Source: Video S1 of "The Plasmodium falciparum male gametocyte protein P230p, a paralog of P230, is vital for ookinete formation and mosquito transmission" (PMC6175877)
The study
The authors disrupted the p230p gene in the human malaria parasite P. falciparum (NF54 strain) using CRISPR/Cas9, and compared mutant with wild-type gametocytes, gametes and mosquito stages. P230p is expressed in male, not female, gametocytes.

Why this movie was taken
It is one of a set (Videos S1-S6) of live light-microscopy preparations of cultured mature gametocytes, activated in vitro with fetal calf serum at room temperature so that males can form motile gametes (exflagellation). Such preparations were examined in a Bürker counting chamber about 10-20 min after activation. The file caption does not state the genotype; from file order it is probably wild-type NF54, but this is not certain. Single bright-field view with no fluorescent marker; the round field is the microscope's field of view, most cells are human red blood cells, and the bright straight lines are probably the chamber's ruling. A '10x' mark is visible in the view. No clock or scale bar; frame interval not given.

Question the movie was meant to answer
What do activated male parasites do, and how do they and the surrounding red blood cells behave relative to each other?

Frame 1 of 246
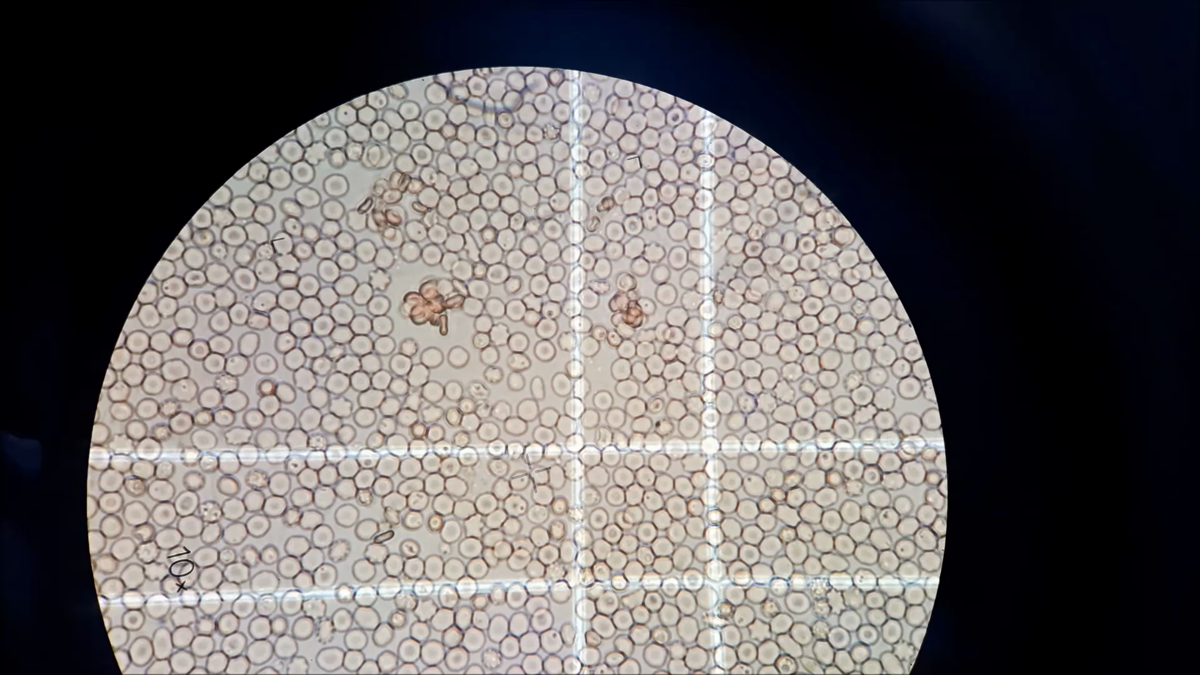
The preparation is a mixed culture in which a minority of *P. falciparum* sexual-stage parasites sit among many uninfected human red cells. Serum and the drop to room temperature have triggered the mature gametocytes. From other work, a triggered gametocyte rounds up and leaves its host cell. The male then goes through three rapid rounds of mitosis to form eight beating, flagellum-like gametes [PMC8561384]. Females become round, immotile macrogametes. An exflagellating male holding more than four red cells counts as an "exflagellation centre" [PMC2851734], and the experiment asks whether that motility and adhesion occur here; P230p, a male-expressed protein, is the candidate being tested, though this sample's genotype is not confirmed.

Most red cells now lie as a settled, close-packed monolayer of separate discs, some of them crenated, so red cells are not sticking together in general. In contrast, red cells pile up in three clumps, several cells overlapping or tipped on edge, with sparser areas beside them. These are probably exflagellation centres, the gaps perhaps left by cells drawn in. Well away from them, two tilted red cells flank a small pale body, which could be a male or its remains but cannot be identified. A still frame cannot exclude passive aggregation, and no flagellar gamete is resolved; jostling confined to these groups would point to living males inside. Small, granular round cells scattered between the discs may be other parasites, but their sex and stage cannot be assigned.

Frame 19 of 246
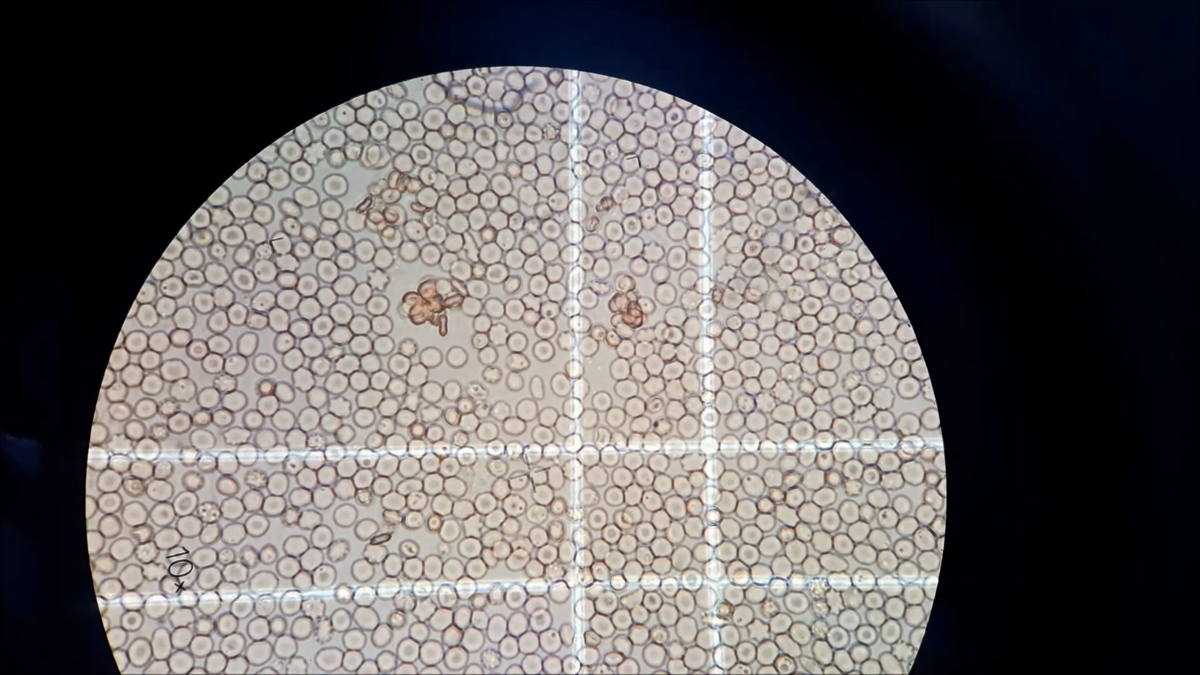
The surrounding red cells stay settled and keep the same neighbours, while small movements appear within the clumps. The cells of the loosest clump change their overlap and tilt, and those in the two compact clumps shift only slightly without coming apart. Because nearby discs do not move with them, bulk flow is a poor explanation. Beating male gametes tugging on attached red cells would produce this local jostling, so the exflagellation-centre reading gains some support. The changes are small, however, and no flagellum is resolved.

The small group away from the clumps is as mobile as the loosest clump. One of its two red cells stays edge-on and swivels slightly, the other rolls to a broader profile, and the pale body remains between them while discs around them hold still. Two cells turning about one small body suggests that they are yoked to it, probably to a male or a free gamete. No clump clearly recruits or loses a red cell, which fits adhesion already established before filming began.

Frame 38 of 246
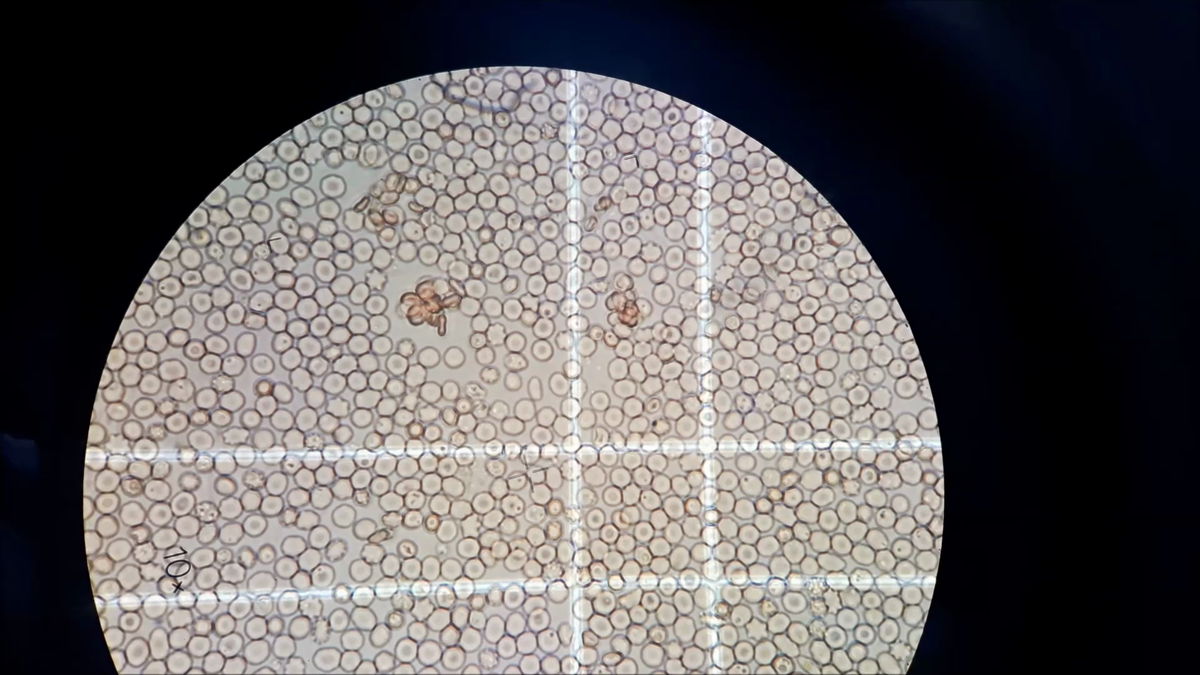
The clumped red cells keep shifting against one another while staying bound, as expected if a living male at the core is pulling on cells it has already attached to. In the smaller compact clump the overlapping cells rearrange slightly, while a disc marked by a small dark dot lies face-on against its side. In the loosest clump the central cells change profile again. The larger compact clump keeps nearly the same outline. None visibly gains or loses a red cell, so adhesion seems to outlast the pulling. The monolayer keeps its neighbour arrangement; its slight common displacement together with the chamber ruling is movement of the view, not cell motility.

In the small outlying group, the red cell that had been edge-on begins to roll towards its flat face, with the pale body now at its end. Its partner also changes tilt, and the discs around them stay still. Coordinated turning on a shared body fits a gamete or small male working between the two cells better than loose rocking. With no flagellum resolved, gamete activity remains an inference from how the red cells move.

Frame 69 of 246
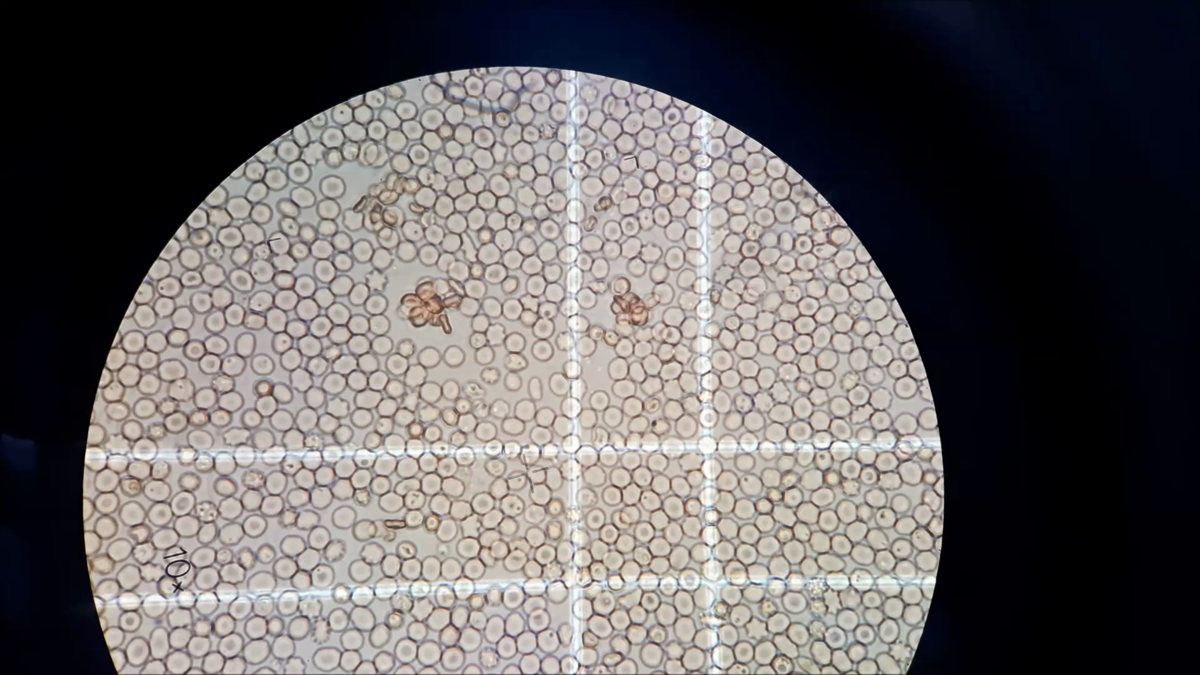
The smaller compact clump now gives the clearest sign of active pulling: a red cell at its side is flipped onto its edge. This is the disc with the small dark dot, which had lain face-on against the clump from the start, so it is neither newly captured nor released from the bundle. Within two or three frames around frame 54 it tips up, and it then projects as a stiff-looking arm that swings outward until about frame 67, when it begins to roll back towards its face. The bundle repacks at the same time. The discs around it hold their places, so the force arises within the clump, as expected if a male's beating gametes are dragging on attached red cells.

The larger clump is quieter but not still: its projecting edge-on cell slowly pivots through roughly 20-25 degrees while its base stays attached. The loosest clump's central cells keep tilting beside a marginal cell that stays edge-on. In the small outlying group, the first red cell rolls flat and slides partly over a settled disc, and its partner then turns sharply edge-on. The two take turns, which points to one source of force between them, though no flagellum is resolved.

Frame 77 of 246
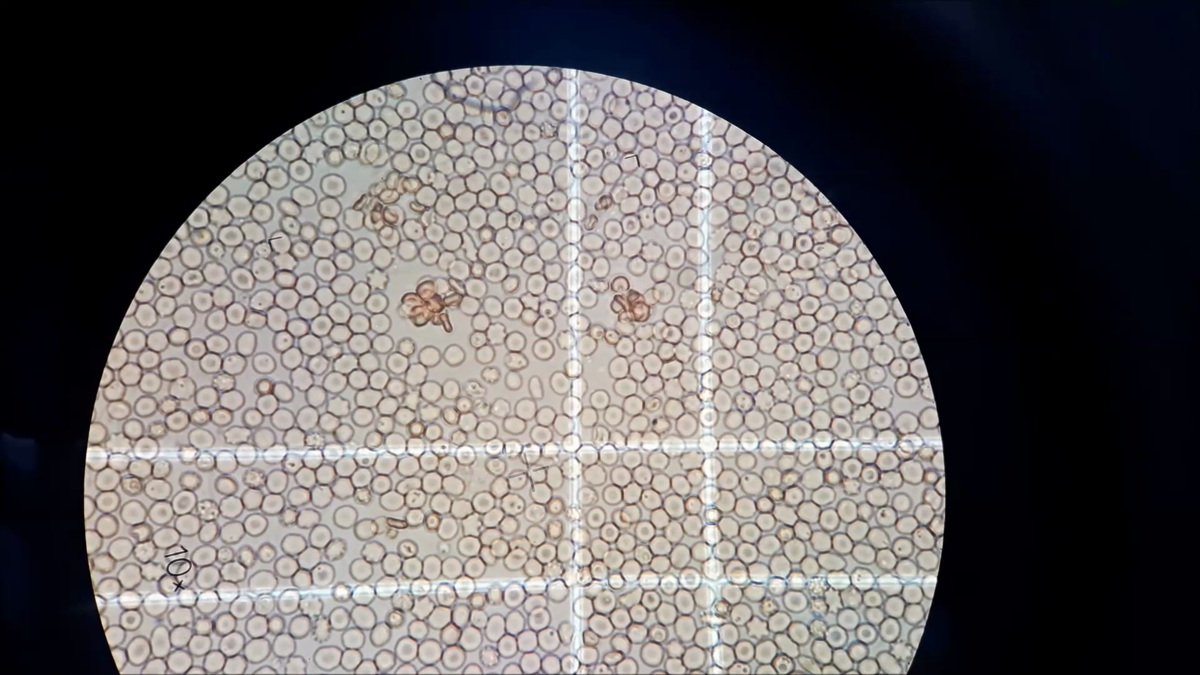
The red cell flipped up at the side of the smaller compact clump is eased back down while staying attached. Over this brief interval its narrow oblique profile widens to a nearly face-on disc, lying between the clump and the next settled disc and overlapping both. The fall is slower than the sudden tipping, so it could be settling under its own weight once a pull from the male eased. The overlapping cells of the bundle repack meanwhile, so force still acts inside it. The loosest clump changes little, its marginal cell remaining narrow, and the larger clump is essentially unchanged.

In the small outlying group, the second red cell stays edge-on and pivots slightly, with the pale body now visible as a separate small round profile beside it and the first cell lying flat against a settled disc. The monolayer's neighbours stay put, and no clump gains or loses a cell.

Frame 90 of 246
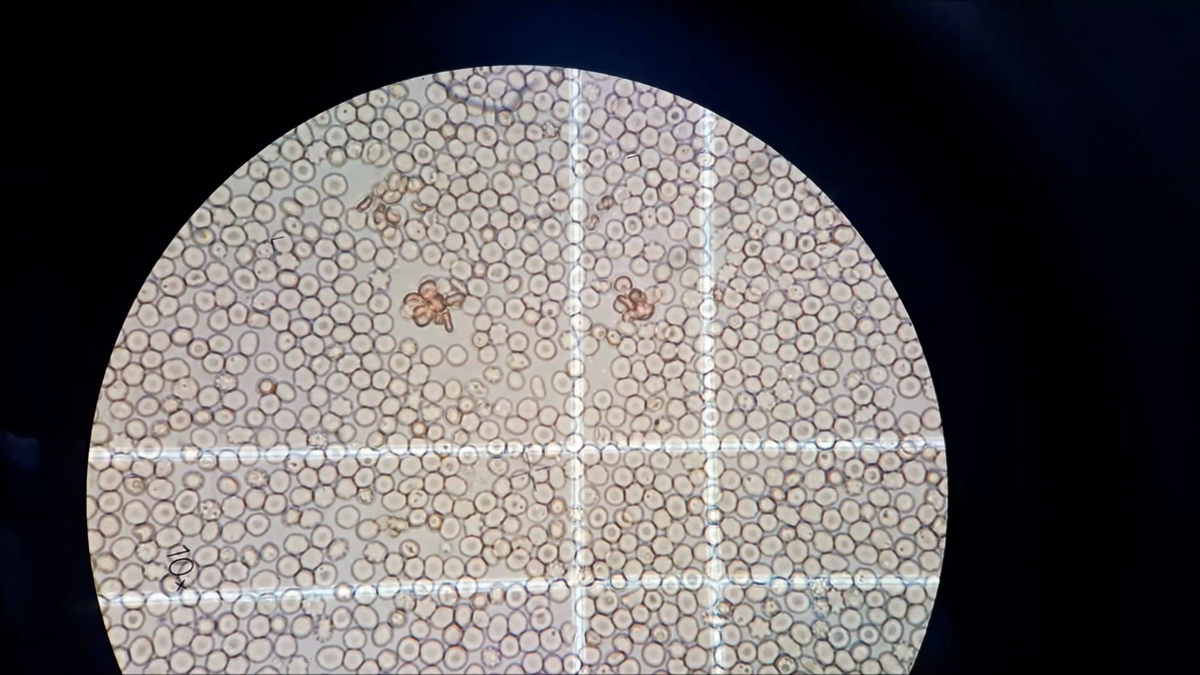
Red cells in the smaller compact clump are being repacked again without being released, as expected if a male at its core is still pulling on cells it has bound. The tight bundle loosens slightly, so that individual tilted cells are easier to tell apart, while the disc at its edge stays attached and face-on, overlapping its settled neighbour. Together with the earlier tightening, this suggests the bonds hold while the force on them varies, probably as beating gametes change direction. The loosest clump's central cells also change tilt. The larger clump barely changes, and its projecting cell keeps the angle it has reached; its male may be weak or spent, or its cells too tightly packed to move.

In the small outlying group, the second red cell rolls from edge-on to a broad, crumpled profile and comes to lie against the pale body. Its outline is dented rather than smoothly round; in *P. berghei*, single male gametes attaching to a red cell deform it in this active way [PMC2851734], which makes a gamete here more likely. The surrounding discs keep their neighbours, and no flagellum is resolved.

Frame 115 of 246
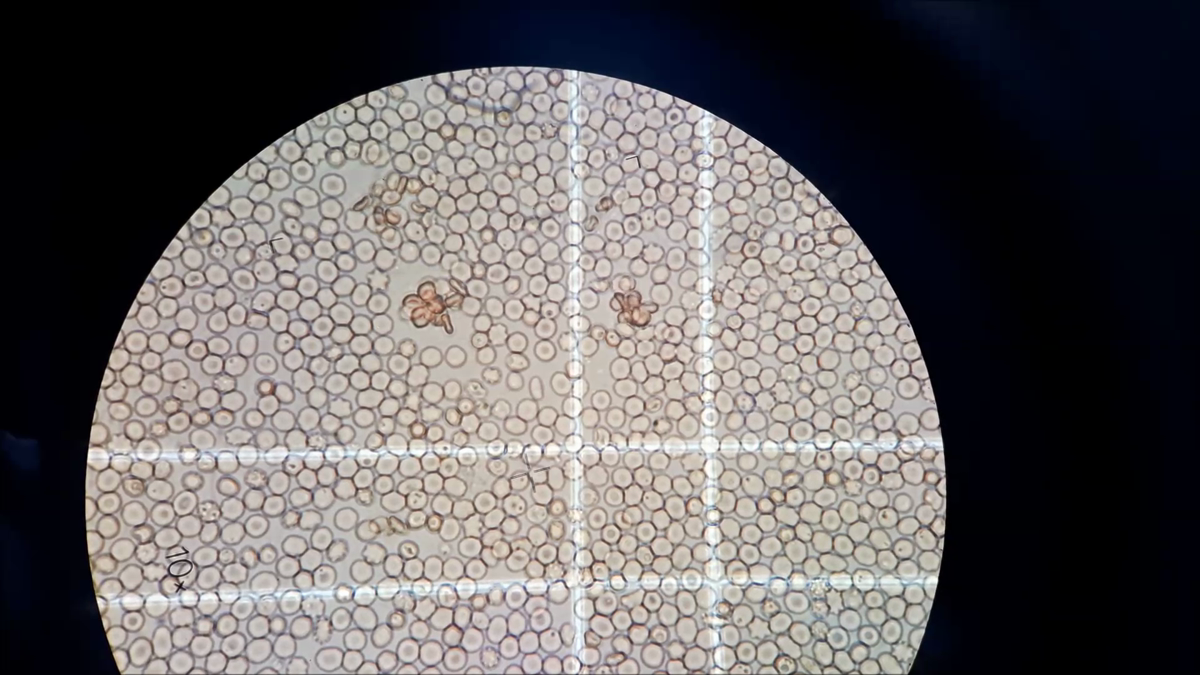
The smaller compact clump drags the disc at its side inward and tips it up for a second time. The disc, which lay face-on and overlapping its settled neighbour, slides off that neighbour toward the bundle. By about frame 112 it stands edge-on, projecting from the clump again. This is the same cell that was flipped earlier, so it is probably held by the male, a gamete or another bound cell, and is moved repeatedly without joining the bundle. The bundle itself spreads and repacks into broader, overlapping profiles, its strongest movement so far. Nearby discs stay settled, so the force still appears to come from within the clump.

The loosest clump's central cells keep tilting beside the narrow marginal cell. The larger clump keeps its rosette and projecting cell. In the small outlying group, the crumpled red cell narrows towards edge-on again against the pale body. No cell is clearly released from any clump, and no flagellum is resolved, so beating gametes remain the inferred motor.

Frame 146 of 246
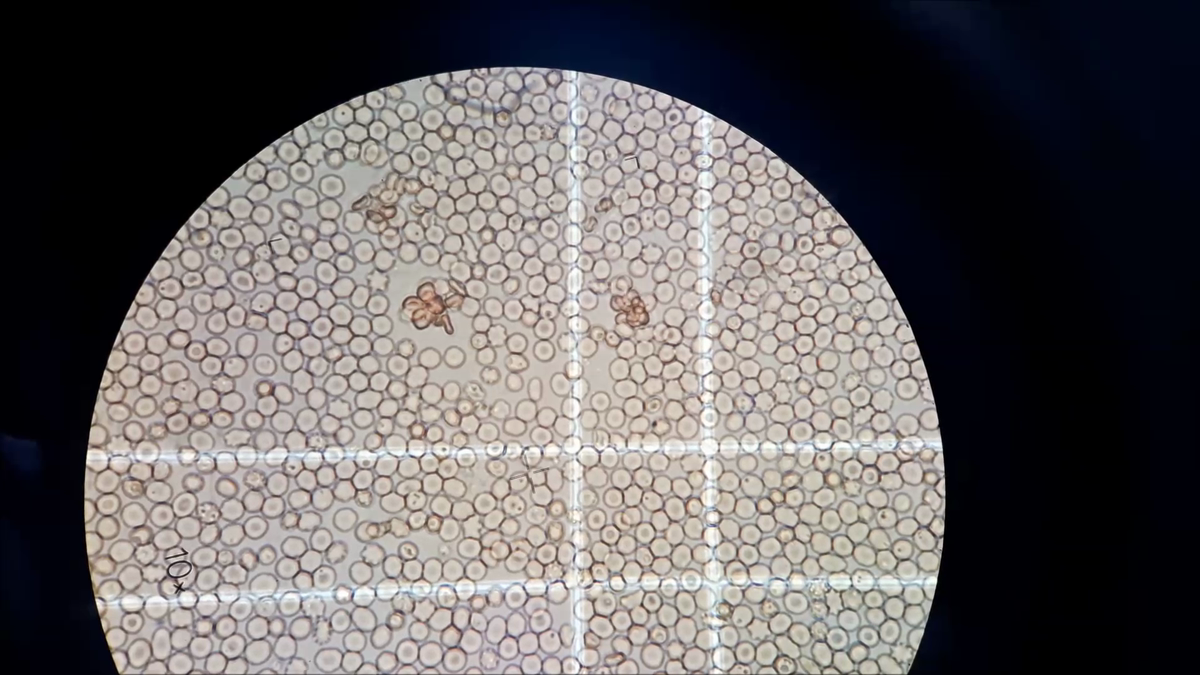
The red cell projecting from the smaller compact clump lies down once more. It stays on edge until about frame 128, then rolls flat within a few frames and rests face-on beside the bundle, still attached. The bundle gathers into a dense pile of steeply overlapping cells and then repacks only slightly. One cell tipped up twice and laid back twice argues against simple passive clumping, which should settle into one arrangement. The bonds therefore probably tolerate repeated changes in load, while the still neighbouring discs place the force inside the clump.

The loosest clump makes its largest move: around frames 115-130 its two central cells swing round together, from upright to oblique, and stay that way. At nearly the same time the second cell of the small outlying group flips from edge-on to a broad face within about five frames, and the first draws into narrow profiles beside the pale body. Shared timing may be chance, since the three sites are far apart and the discs between them do not move. The larger clump keeps its rosette and projecting cells. I see no clear capture or release of a red cell, and no flagellum is resolved.

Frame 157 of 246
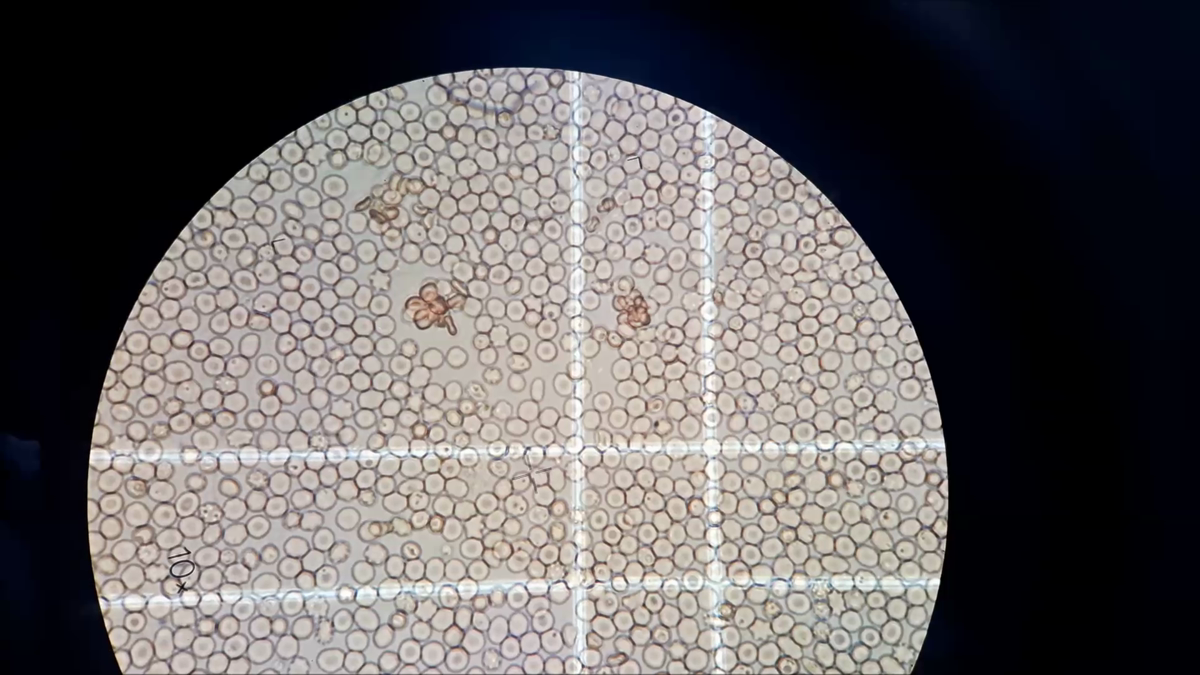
A settled disc beside the smaller compact clump starts to move toward it. This disc lies beyond the face-on dotted cell and had kept its place since the start; by the end it has shifted about a quarter of a cell diameter inward while discs on its far side stay put. Because only this disc moves, flow is unlikely. A gamete reaching out from the clump may be pulling it, or it may be dragged through contact with the dotted cell. The bundle itself stays dense and repacks. In the loosest clump one central cell tilts more steeply and darkens beside its partner, and none leaves. The larger rosette and its projecting cells are essentially unchanged.

The small outlying group moves only slightly, its pale body and two red cells staying together. Elsewhere the discs, crenated cells and scattered granular cells keep their positions relative to one another, their slight common shift with the ruling being drift of the view. The granular cells show no sign of exflagellation, but that alone cannot identify them as females or inactive males. No flagellum is resolved.

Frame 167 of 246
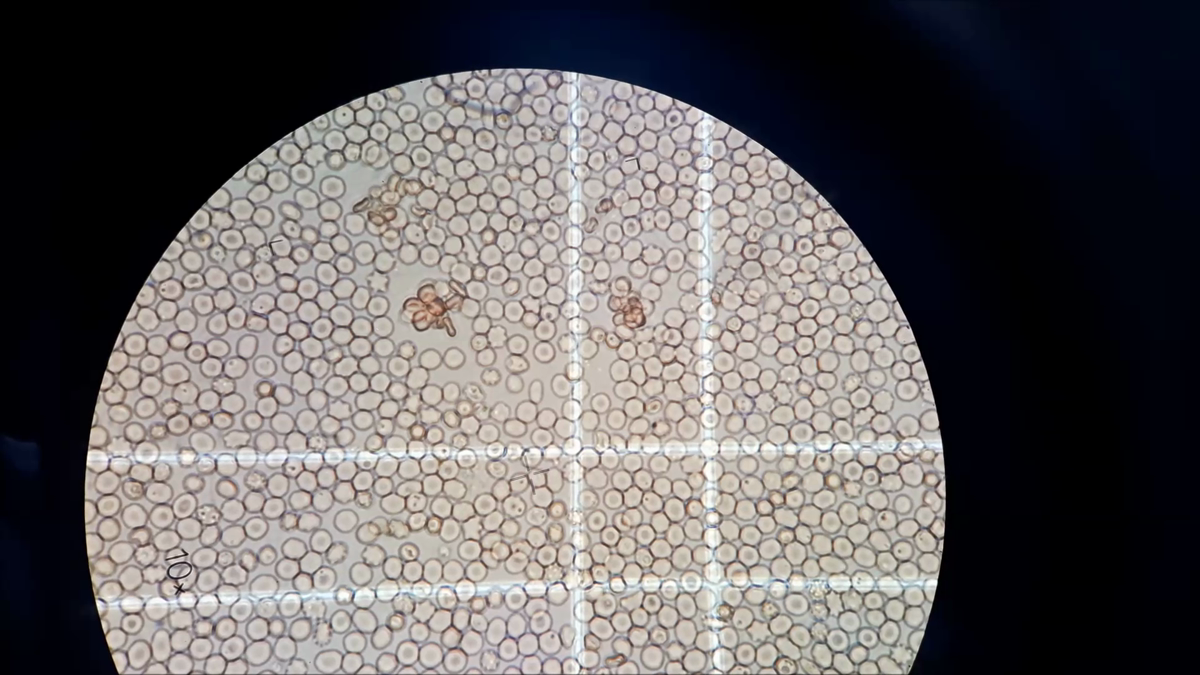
The smaller compact clump is drawing a second red cell in. The outer disc that had begun to shift now travels about another third of a cell diameter toward the bundle, still face-on, while discs on its far side stay put. This is the clearest approach of a free disc so far. A gamete from the male at the core probably has hold of it, directly or through the dotted cell already bound there, although chance contact between the two discs could also transmit the pull. The bundle repacks meanwhile without coming apart.

In the loosest clump, the overlapping cells shift modestly and a slender edge-on cell still angles outward at the margin, as expected of cells held by few contacts. In the small outlying group, the first red cell rolls from narrow back towards its flat face beside the pale body. The larger rosette keeps its arrangement and projecting cells; its male, if present, could be weak or spent, or the cells too firmly held to move. No red cell is released, and no flagellum is resolved to confirm the motor.

